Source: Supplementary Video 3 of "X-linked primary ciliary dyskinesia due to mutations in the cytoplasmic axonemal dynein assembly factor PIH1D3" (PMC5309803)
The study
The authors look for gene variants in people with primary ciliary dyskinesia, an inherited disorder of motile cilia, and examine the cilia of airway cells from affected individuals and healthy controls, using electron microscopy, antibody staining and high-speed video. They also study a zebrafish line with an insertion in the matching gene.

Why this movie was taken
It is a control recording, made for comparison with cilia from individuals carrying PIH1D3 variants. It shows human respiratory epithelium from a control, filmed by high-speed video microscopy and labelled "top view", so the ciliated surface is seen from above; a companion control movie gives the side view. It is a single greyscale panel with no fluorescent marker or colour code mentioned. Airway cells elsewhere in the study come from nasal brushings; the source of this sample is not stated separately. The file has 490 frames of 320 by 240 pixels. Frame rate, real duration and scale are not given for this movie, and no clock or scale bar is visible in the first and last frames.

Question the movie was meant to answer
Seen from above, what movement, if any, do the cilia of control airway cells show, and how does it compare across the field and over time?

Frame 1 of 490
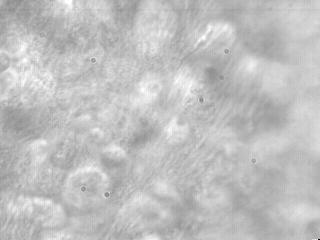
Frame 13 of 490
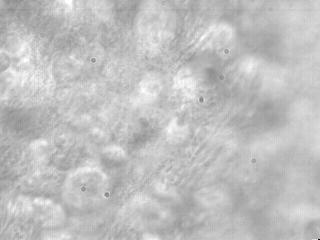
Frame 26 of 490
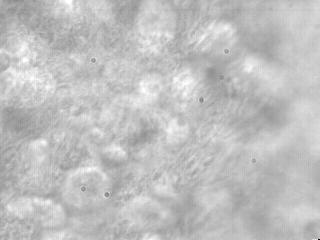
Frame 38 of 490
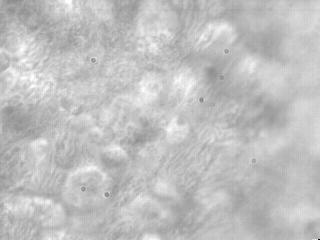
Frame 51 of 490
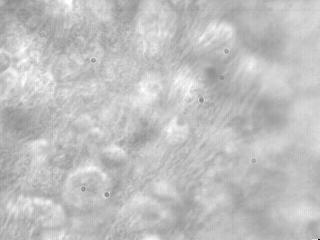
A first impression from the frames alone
The ringed cell's rim carries a second, slower ciliary rhythm directly beside the 45-frame patch. The kymograph shows 11 strong cycles in the patch. Below an abrupt border, fainter dark slanted traces just above the bright arc recur at about frames 31, 88, 140, 186, 246, 305, 361, 413 and 472. These times were read by eye, to within a few frames, and give a mean near 55 frames against about 45-46 next door. The rapid part of both traces runs away from the ringed cell, so the cilia probably share a beat direction but not a rate. Neighbouring cilia would be expected to interact strongly through the fluid, so failure to lock at such short range is notable, and the border may be a cell boundary. It also weakens the earlier reading that the sweep reaches the ringed cell last as part of one metachronal wave: part of that lag may come from two oscillators slipping past each other.

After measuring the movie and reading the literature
Neighbouring airway cilia beat at different rates
In one film of healthy human airway cilia seen from above, two spots a few pixels apart keep different beat rates and slip past each other, and the rest of the field is likewise divided into regions with their own rhythm.

Limits first. There is one control film from above, with no cell outlines, frame rate or scale, so cell identity, mechanism and repeatability could not be tested. The one comparable control, a side view, shows no such borders (0 of 1; 38-44 frames along its edge).

What is seen: at one border, a patch beats every 45.5 ± 0.7 frames over 11 cycles, while a spot at the right-hand corner of the ringed profile beats about every 55 frames over 9 beats. The rim loses 1.6 cycles on the patch, so this is slip and not a fixed delay. The change occurs within about 5 px, measured with a 9-px window. The film does not drift or repeat frames. Two of three rim spots give 55; the third is irregular and fits 64 best, and the rim pixels also carry the 45-frame rhythm. The straight edge in the kymograph is partly a compression-block edge.

The first reader's attribution needs narrowing. The left rim follows the patch with a constant lag, and the ring interior has no clear rhythm. So the ringed cell does not carry one slower rhythm, and slip contaminates the apparent wave only at that corner. The slow spot probably belongs to a 55-56-frame region up and right: the lag stays within 16-33 frames for 9 of 9 beats. That range is loose and the link between them is weakly periodic, so I put this at 70%.

The border is not alone. A strict segmentation finds 10 domains, and 6 of 8 adjacent pairs differ by 4 frames or more. Some regions change gradually instead, and the largest domain absorbs such a gradient.

Domains also look stretched along the beat axis, measured by optical flow at 59-60 degrees. Period varies 2.1 times more across it than along it over 20 px. But a simulation of round cells smeared by their own strokes reaches that value if the sweep is 40 px or more, and only 6 of 10 domains point that way. The stretching is therefore unproven.

Failure to lock needs no special cause at a 20% mismatch. Uneven rim intervals hint at weak pulling by the patch, but 8 intervals and a coupling test above chance at only 1 of 3 spots cannot decide.

The paper calls the control beat "healthy coordinated", and I found no map or figure of it. Frequency patches without global locking are known from zebrafish nose and brain, and human airway cultures are known not to beat uniformly. What is left is a human example of a known behaviour, followed beat by beat at one border.

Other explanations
1. Codec artefact. A codec cannot turn 45 into 55 frames, and the slow signal spans several blocks; it does sharpen the visible step. 2%.

2. Defocused shadow of the patch. 1.6 cycles of slip in 9 beats rule it out as the whole account, though it can supply the 45-frame tone at the rim. 1%.

3. No true 55-frame cilia, only overlap of 45- and ~60-frame neighbours. 55.5 and 55.0 beat every other second tone at 2 of 3 rim spots; the third prefers 64.0. 6%.

4. A separate slow cell or the ringed cell itself, not the up-right domain. Left rim locked to the patch and ring interior without rhythm speak against the ringed cell; a separate small cell is not excluded. 25% together.

5. Weak pulling of the rim by the patch (an addition, not an alternative). For: rim intervals 55, 50, 48, 55, 65, 55, 51, 57 with one large phase step (0.47 against 0.04-0.24). Against: only 8 intervals and 1.6 slip cycles; intermodulation gain above chance at 1 of 3 rim spots (0.051 against 0.042), below chance at 2, and also not above chance in the up-right domain; the patch shows no return effect (SD 0.7). About 25%; cannot tell.

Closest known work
Nearest: PMC9940908 (Ringers et al. 2023, opened, passages), zebrafish nose and adult brain: beat frequency heterogeneous but organised in stable patches, cilia of one cell sharing a rate, coherence dropping at about 20-30 µm. Same: patches, neighbours at different rates, no global locking. Differs: species and tissue. Left as new: a human airway example with the slip followed beat by beat at one border (9 beats).

PMC6467870 (opened, passages): human airway cultures "do not beat uniformly"; coordination length measured; no border or slip traces in passages read.

PMC10394421 (opened, passages): per-pixel frequency maps and spread in mammalian airway cultures; a method.

PMC8827335 (opened, passages): metachronal wave field in six species; no text matching patches or domains beyond a cited title.

PMC11870595 (opened, passages): domains of coordinated motion in mouse brain ventricles defined by direction; no CBF difference between regions of straight and convoluted flow.

PMC4113993 (abstract only): two Volvox flagella with distinct intrinsic rates synchronise when close, less when apart; relevant to rival 5.

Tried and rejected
Raw per-pixel FFT peak map: confused by second harmonics; replaced by harmonic fits. Hilbert phase of the pooled rim strip: false mean of 48 frames because two tones share it. Event picking at y163 x94: irregular (SD 14). Intermodulation test for coupling: inconclusive, 1 of 3 spots. Texture axis (47 degrees) as beat axis: replaced by optical flow (59-60 degrees). "Stripes several cells long" from my first draft: withdrawn, since the smear simulation can reproduce the elongation. Conversion to Hz or µm: impossible, no frame rate or scale for this movie.

